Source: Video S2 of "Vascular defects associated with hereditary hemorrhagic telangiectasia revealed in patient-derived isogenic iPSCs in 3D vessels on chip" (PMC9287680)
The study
Hereditary hemorrhagic telangiectasia type 1 (HHT1) is a genetic blood vessel disease caused by mutations in ENDOGLIN (ENG). The authors made induced pluripotent stem cells from a mosaic patient, giving isogenic lines with and without the heterozygous nonsense mutation ENG c.1678C>T. They differentiated these into endothelial cells and compared them in 2D culture and in 3D microfluidic vessels on chip, grown together with primary human brain vascular pericytes.

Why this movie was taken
It is part of a fluorescent dextran permeability assay. FITC-dextran (40 kDa, green) was added to the medium channel of the chip and vascular segments were filmed in real time. Left panel: HHT1 WT (isogenic healthy control). Right panel: HHT1 c.1678C>T (mutant). Green reports the dextran, not the cells; the vessels were pre-stained with fluorescent agglutinin, but only the dextran is labelled in these frames. The related figure used a 10x EVOS microscope. Scale bars 200 µm. No clock is printed; the related figure compares 0 s and 30 s, but whether the movie covers exactly this span is unsure.

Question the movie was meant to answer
How is dextran distributed inside and outside the vessels over time, and does this differ between the two genotypes?

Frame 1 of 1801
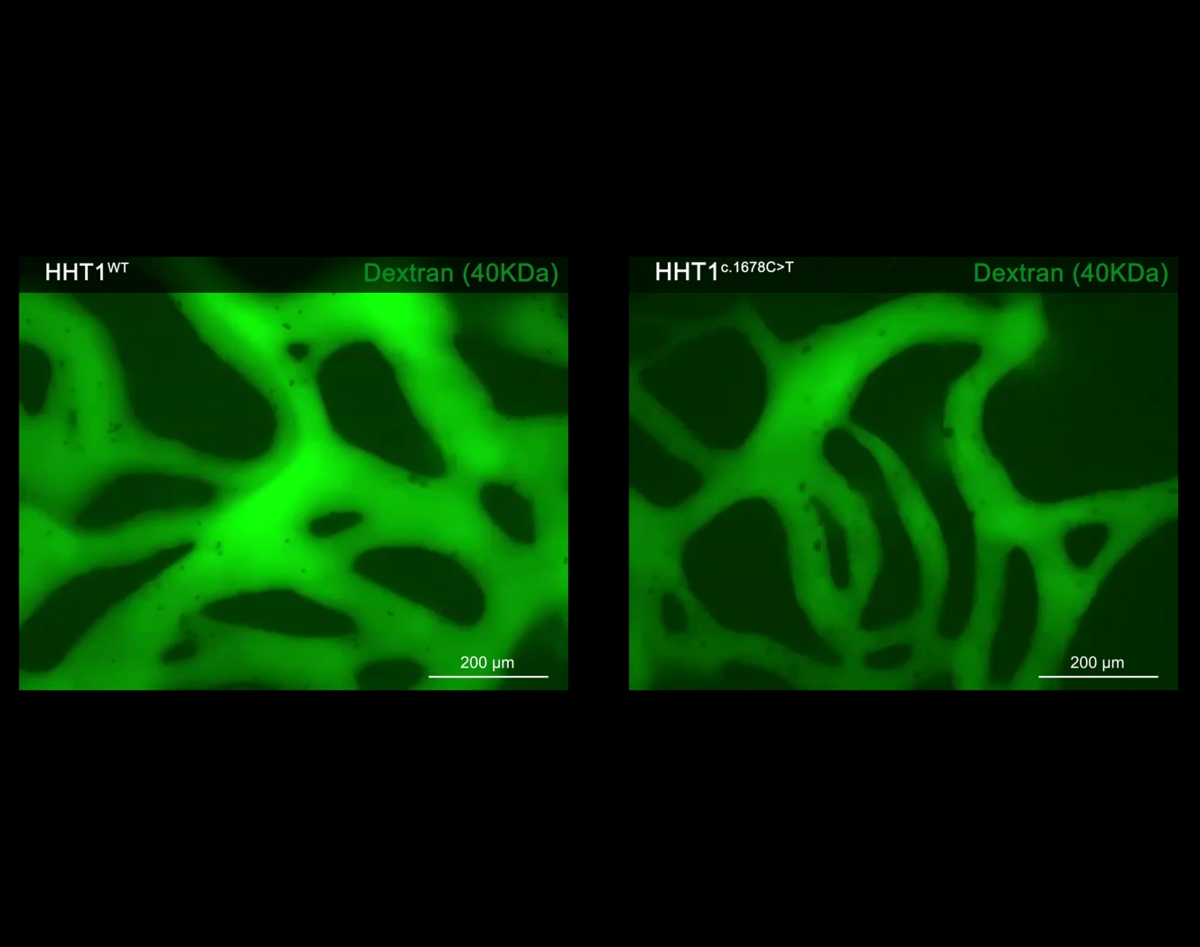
Endothelial cells derived from the patient's iPSCs have assembled with brain pericytes into branching tubes inside a hydrogel, and both networks are already perfused: FITC-dextran fills continuous, connected lumens, so they are open to the medium channel. The dark islands between branches are the surrounding matrix, where the unlabelled pericytes would be expected to sit against the outer vessel walls.

In healthy endothelium, VE-cadherin and tight junctions seal neighbouring cells and slow the escape of a 40 kDa tracer, while pericytes help stabilise that seal. Endoglin is an endothelial co-receptor for BMP9/TGF-β signalling, and the nonsense allele probably halves its dose. The assay asks whether this weakens the barrier, which would show as dextran accumulating in the matrix.

At this moment both genotypes largely retain the tracer, with sharp boundaries between lumen and matrix. The control vessels are wide and merge into broad junctions; the mutant vessels in this field are mostly narrower, with larger avascular gaps. The brighter control lumens may simply be deeper, since widefield signal sums through thickness. A faint haze lies beside the mutant's upper blunt-looking bend and along one nearby branch, possibly early leakage or out-of-focus lumen; only its spread over time can distinguish these.

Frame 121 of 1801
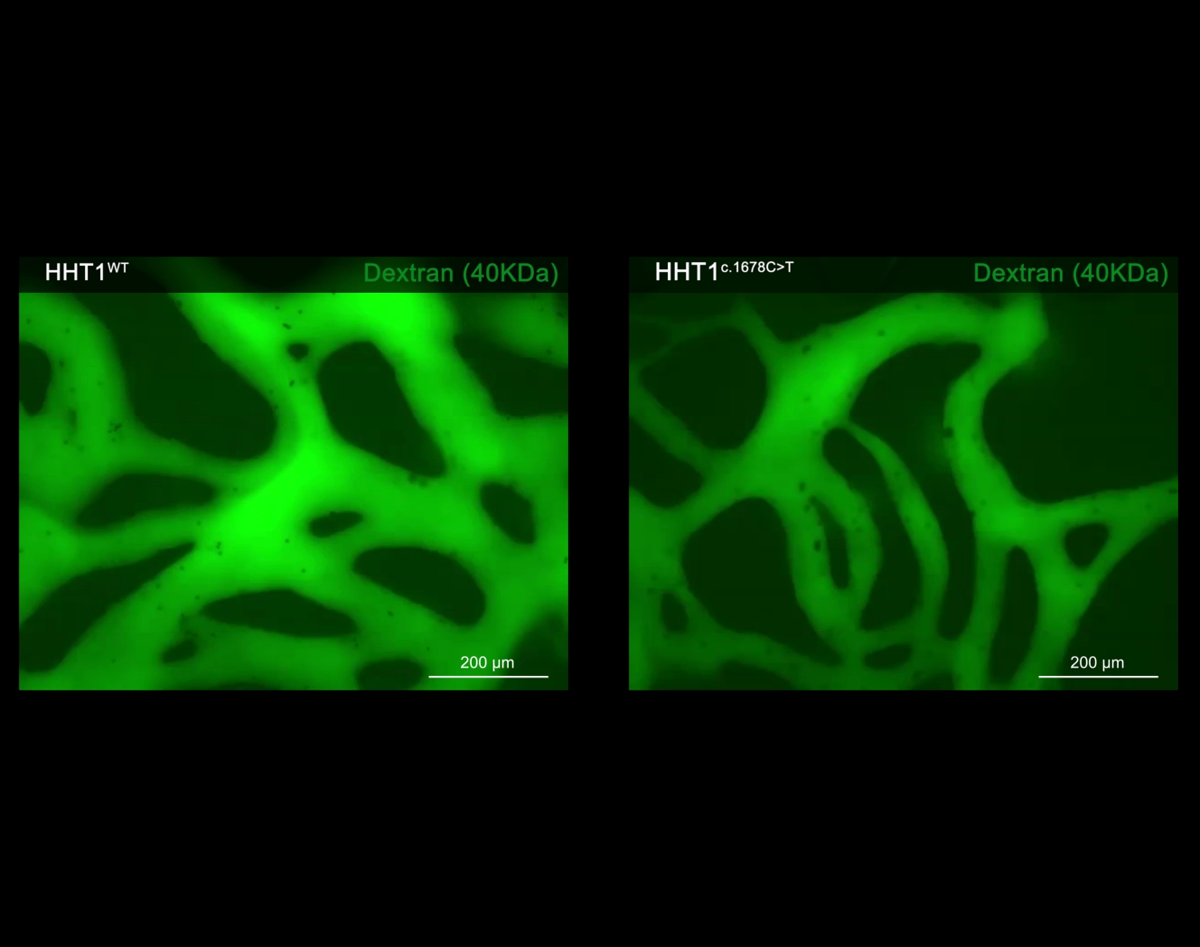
The control lumens are still filling with dextran, while both endothelial walls keep it in. Signal in the control's left-hand trunk rises by about 9% and in a vessel at the opposite edge of the field by about 14%, yet the enclosed matrix stays at the same level, so tracer is arriving in the lumens and the change is not one of exposure. The mutant's main branches change by 2% or less; only its thin outer branches brighten a little. The matrix islands remain dark, so neither wall shows a gap large enough to let tracer pour out. The haze beside the mutant's bend and nearby branch gains only 1–2%, too little yet to separate leakage from out-of-focus lumen.

If the movie spans about 30 s, which is unconfirmed, only about 2 s have passed. Free 40 kDa dextran would probably diffuse only some 20 µm through the hydrogel in that time, and passage through endothelial junctions would deliver little to it. The dark matrix therefore rules out gross rupture, but cannot yet show whether the ENG mutation subtly weakens the barrier.

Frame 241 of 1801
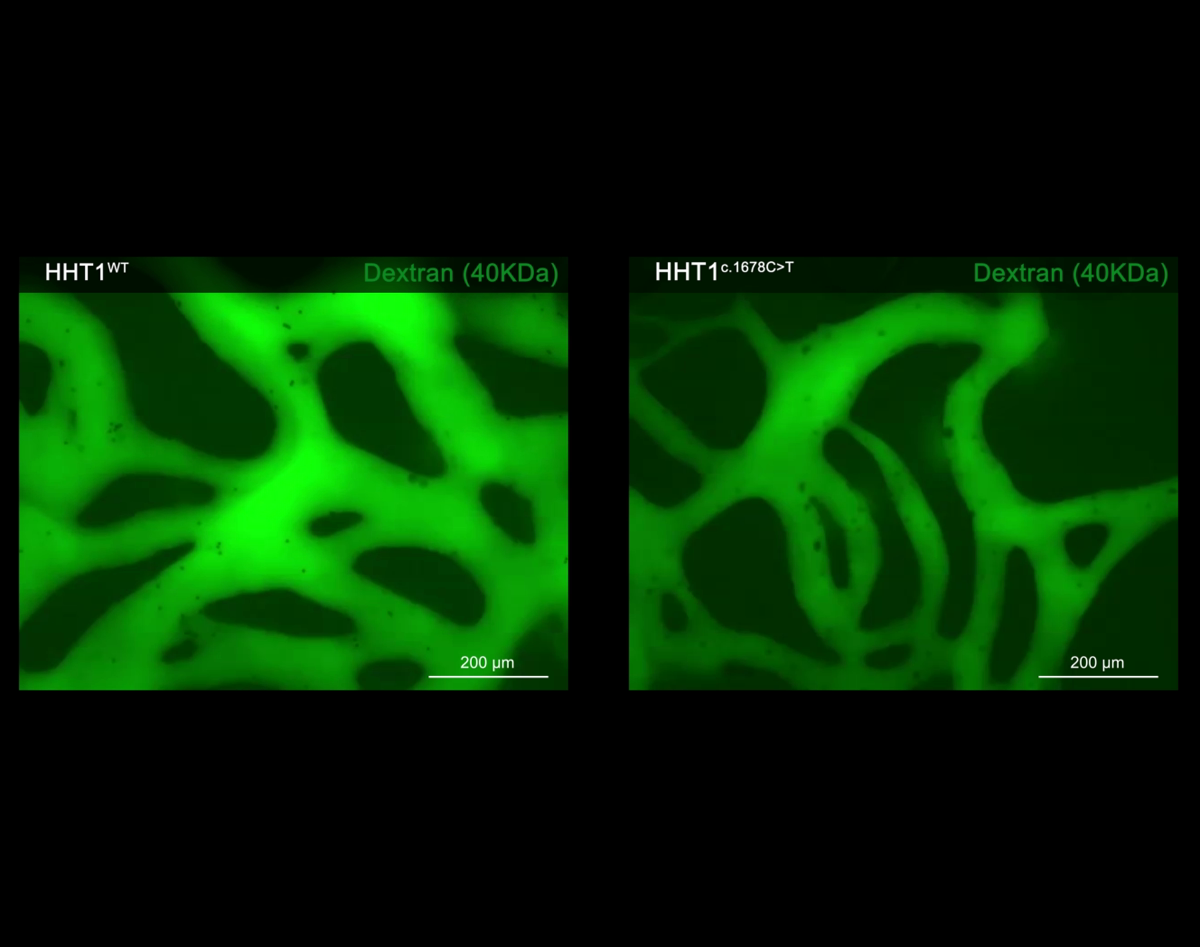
The control network goes on filling: its left-hand trunk gains about another 10%, while the mutant's main lumens stay within 1%. Both endothelial barriers continue to hold most of the tracer, with the vessel margins distinct and the matrix islands dark. The haze at the mutant's branch and bend creeps up by about 1% and 3%. The lumen beside the branch haze does not brighten, so glare from a filling vessel is a poor explanation there, though a change this small needs to persist before it counts as a leak.

The small dark bodies over the lumens, present in both networks, keep their positions. They are probably cells or debris stuck to the vessel wall, or cells lying above or below it, rather than particles carried by flow. Because even tracer spread hides fluid movement, their stillness does not show whether the medium is flowing. If the movie covers about 30 s, only about 4 s have elapsed, so a modest junctional weakness from reduced endoglin could still be undetectable.

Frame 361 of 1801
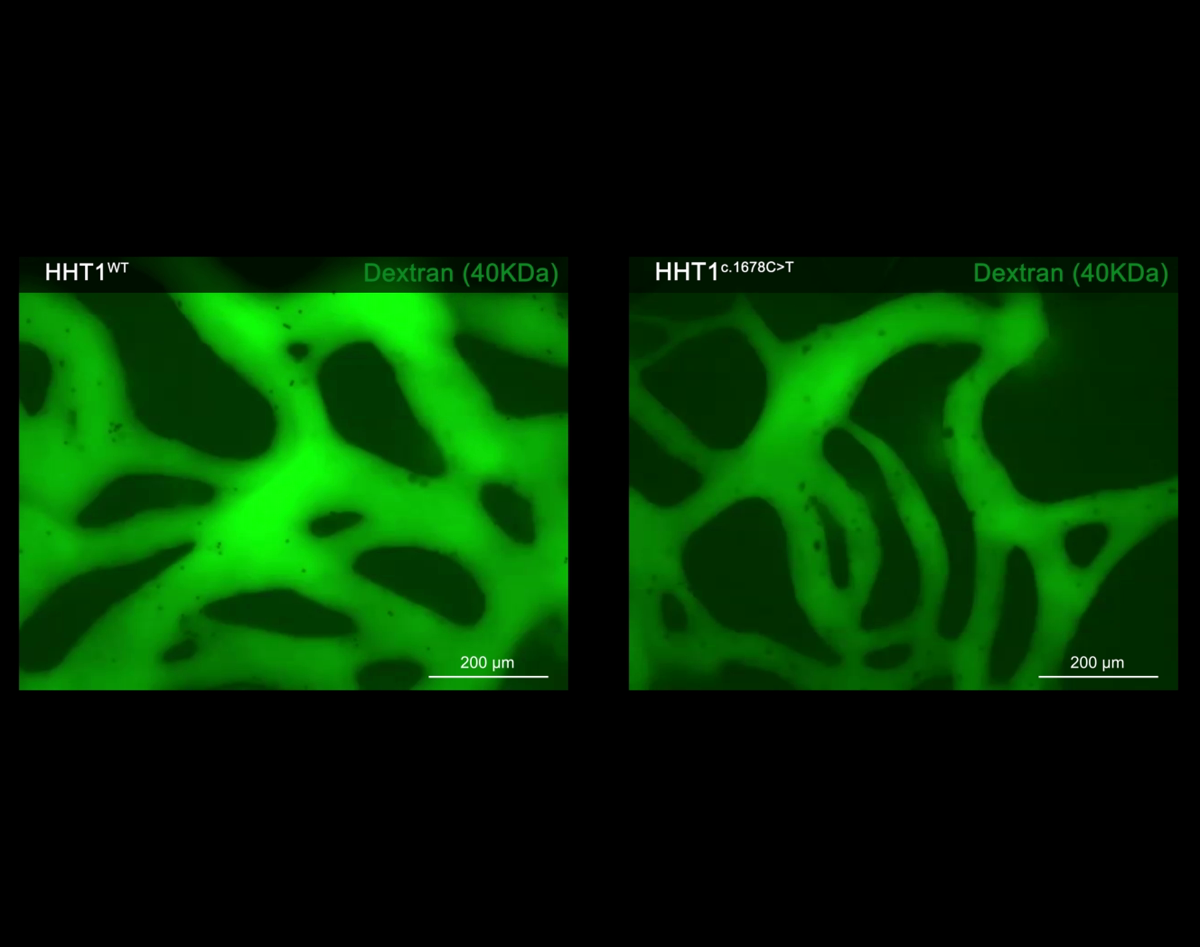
Dextran keeps accumulating in the control lumens, by about 7% in the left-hand trunk, while the mutant's main branches hold level. The interiors of the large control islands stay at their starting level. One end of a small control island, wedged between two branches, lightens by about 3%, but the branches around it are brightening too, so scattered light may account for it. In the mutant the haze at the bend gains about 2% and the patch beside the branch barely changes.

Lumen signal alone is weak evidence about the barrier, because the medium channel can add dextran faster than any escapes; the matrix is the more telling sign. Its faint baseline glow is probably mostly light from out-of-focus vessels, so comparing its absolute level between genotypes would mislead, and only a rise that outpaces the neighbouring lumens would indicate leakage. With perhaps 6 s elapsed, if the movie spans 30 s, endothelial junctions in both networks restrict most of the tracer, and an effect of the ENG mutation is not yet established.

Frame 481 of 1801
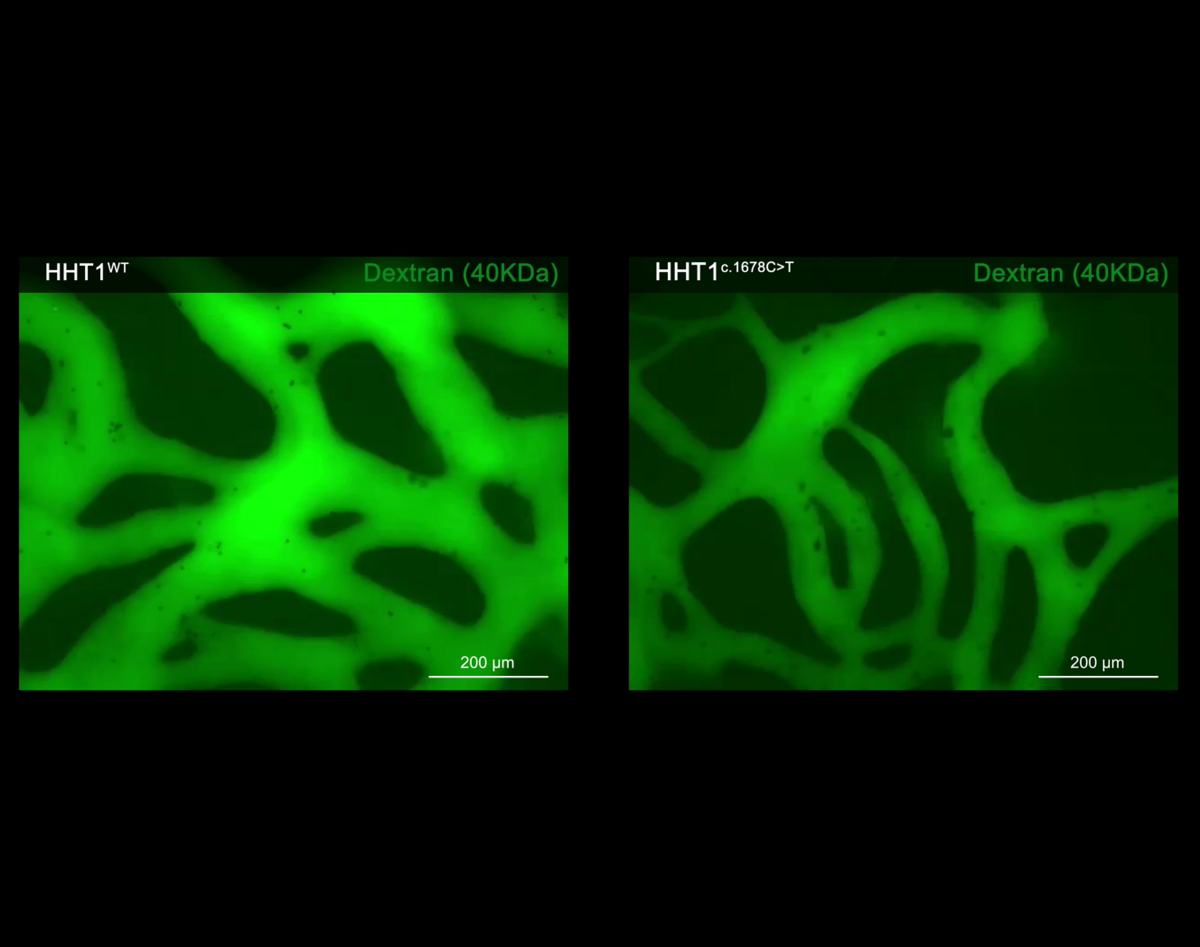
Both endothelial networks still confine most of the dextran. The control lumens continue to fill, now more slowly at about 5% in the left-hand trunk, and the mutant's main lumens hold level. The mutant's two hazes each gain about 2% with no matching gain in the lumens beside them, which begins to favour slow escape over scattered light.

The narrowest matrix gaps now become informative. If the movie spans about 30 s, roughly 8 s have passed, enough for free 40 kDa dextran to diffuse perhaps 40 µm through a loose hydrogel. The slit of matrix enclosed by the mutant's small loop is only about 30 µm wide, yet it stays dark with distinct edges. Diffusion across the gel is therefore probably no longer what keeps it dark; passage through the endothelial wall is the likelier limiting step there. Vessel calibre is also steady in both, so neither pericyte contraction nor a pressure change is visibly altering the lumens. A small difference in junctional permeability caused by reduced endoglin could still go unseen along most of the wall.

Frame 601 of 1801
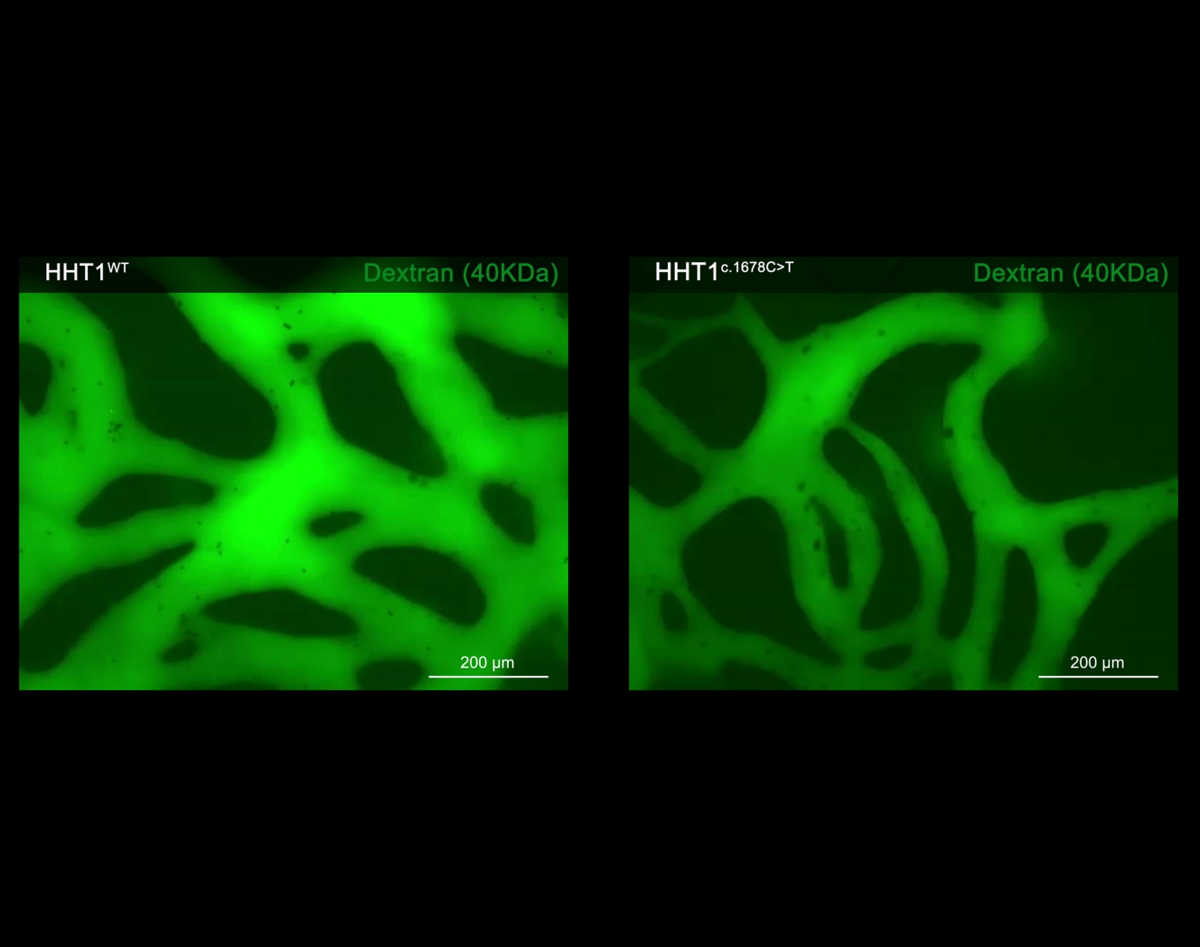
Fluid is moving through the control lumens. A tiny bright speck, perhaps a dextran aggregate or labelled debris, travels along the left-hand control trunk, covering about 200 µm in one direction. Diffusion would not carry a visible particle that far along a directed path, so flow is the better explanation. If the movie spans about 30 s, the speed is about 100 µm/s. Earlier I said the stationary dark bodies could not reveal flow; this speck offers the first clear sign of it, and supports their being fixed at or near the wall. I see no comparable tracer in the mutant, which does not mean its flow has stopped.

Flow through the control network would also supply the dextran that is still raising its lumen signal, by about 4% here. Its large islands stay dark up to their walls. In the mutant the haze beside the branch gains about 2% and its outer edge lies several micrometres further into the gel than at the start, although the lumen next to it has not brightened. That is the pattern a small local leak would give, though one site cannot yet be tied to the genotype.

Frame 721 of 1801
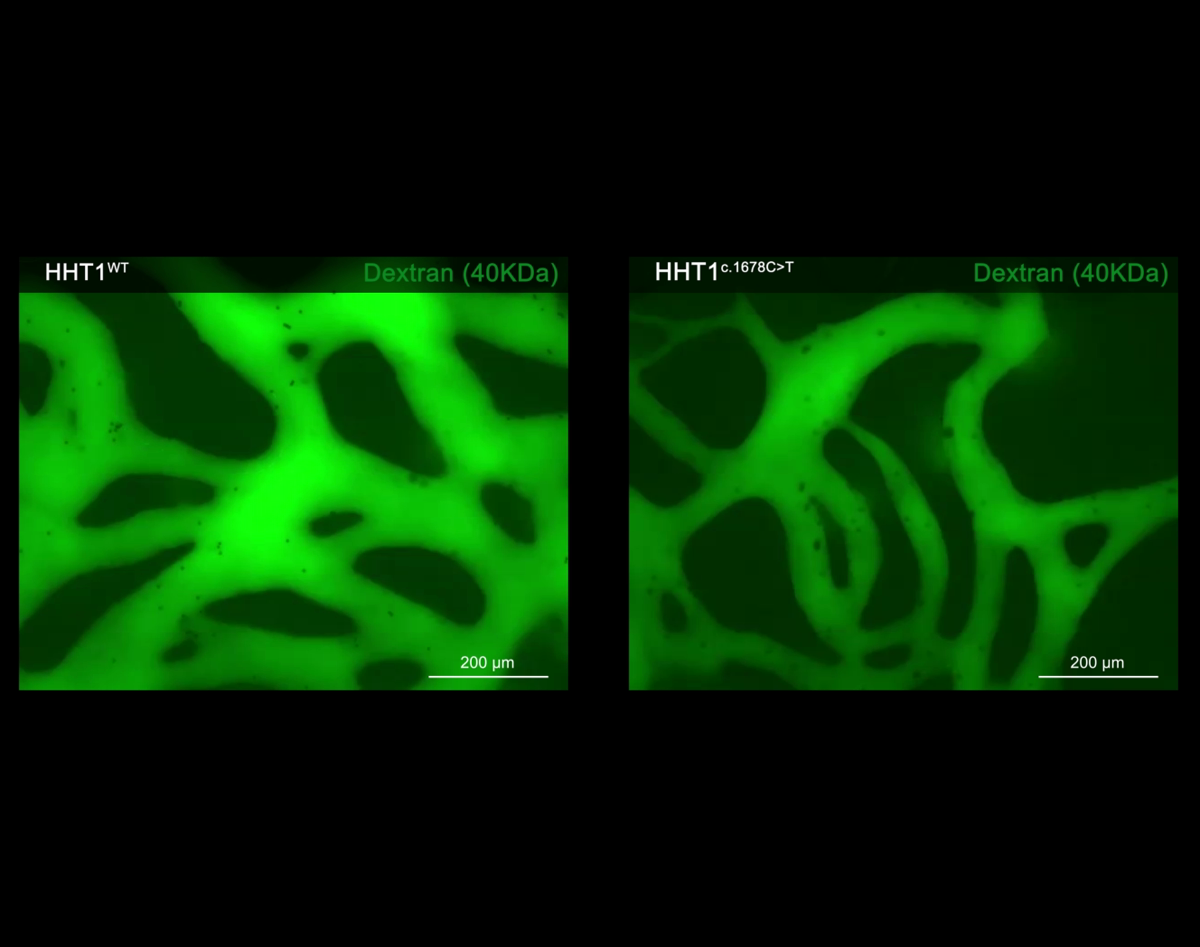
Medium flows from one control vessel into the next. The bright speck passes the cluster of dark bodies at about 60 µm/s, turns into the narrow side branch, speeds up to roughly 400–550 µm/s, rounds the end of the large matrix island at the wide junction and enters the neighbouring trunk. It covers about 430 µm in all, if the movie spans 30 s. The acceleration fits the same fluid being squeezed through a branch only about 50 µm wide, and shows that these lumens form one connected circuit. The dark bodies near its path stay fixed, strengthening the view that they are at or near the wall. If the speck tracks the fluid, wall shear in the side branch is around 0.1 Pa or less, well below typical arterial levels. Endoglin helps endothelial cells sense flow in other systems, but seconds of filming cannot reveal such a response here.

Most matrix beside both networks stays dark. The mutant's hazes gain another 1–2% at perhaps 12 s, while the lumen beside the branch patch does not brighten; the control's lumens, by contrast, are still rising by about 3%.

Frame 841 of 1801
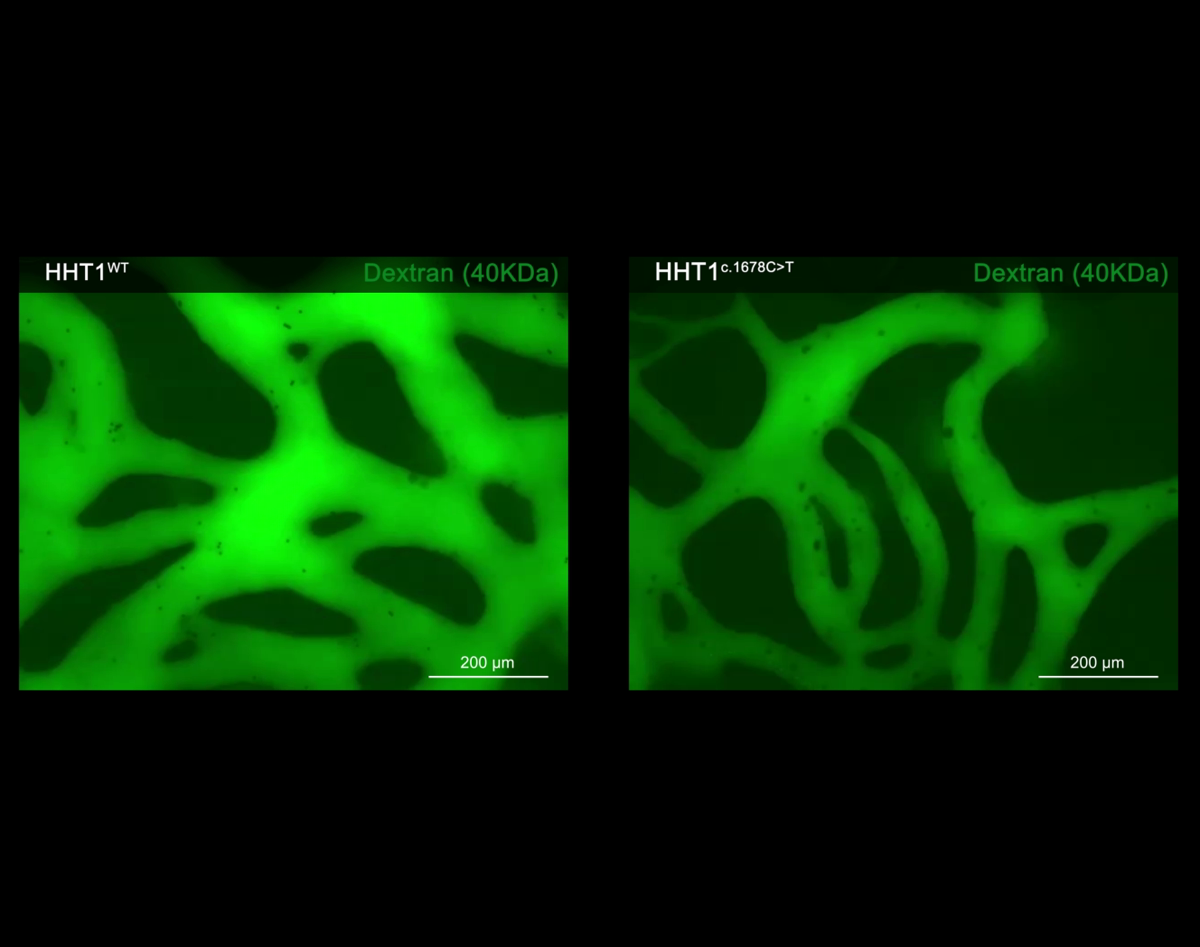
Flow continues, and by more than one route. The first speck runs on along the control's neighbouring trunk and leaves the field, while a second enters from the opposite side and travels about 340 µm along the lower branch beside a small matrix island to the same wide junction, at up to about 400 µm/s if the movie spans 30 s. Two streams therefore converge on that junction. A much fainter speck also starts to drift along a lower vessel in the mutant.

The light ends of two control islands brighten slightly, roughly along with the vessels beside them, so scattered light or a sloping lumen remains possible. The mutant's branch haze gains about 2% although its lumen does not.

In another self-assembled microvessel chip, permeability to 20–70 kDa dextrans was about 0.4–1.9 × 10⁻⁶ cm/s [PMC5556097]. At 10⁻⁶ cm/s, about 14 s would raise tracer in a 30 µm matrix gap by only about 1% of the lumen level, too little to see by eye. Most of both walls therefore lacks large breaches, but a several-fold difference caused by the ENG mutation within this range could remain hidden.

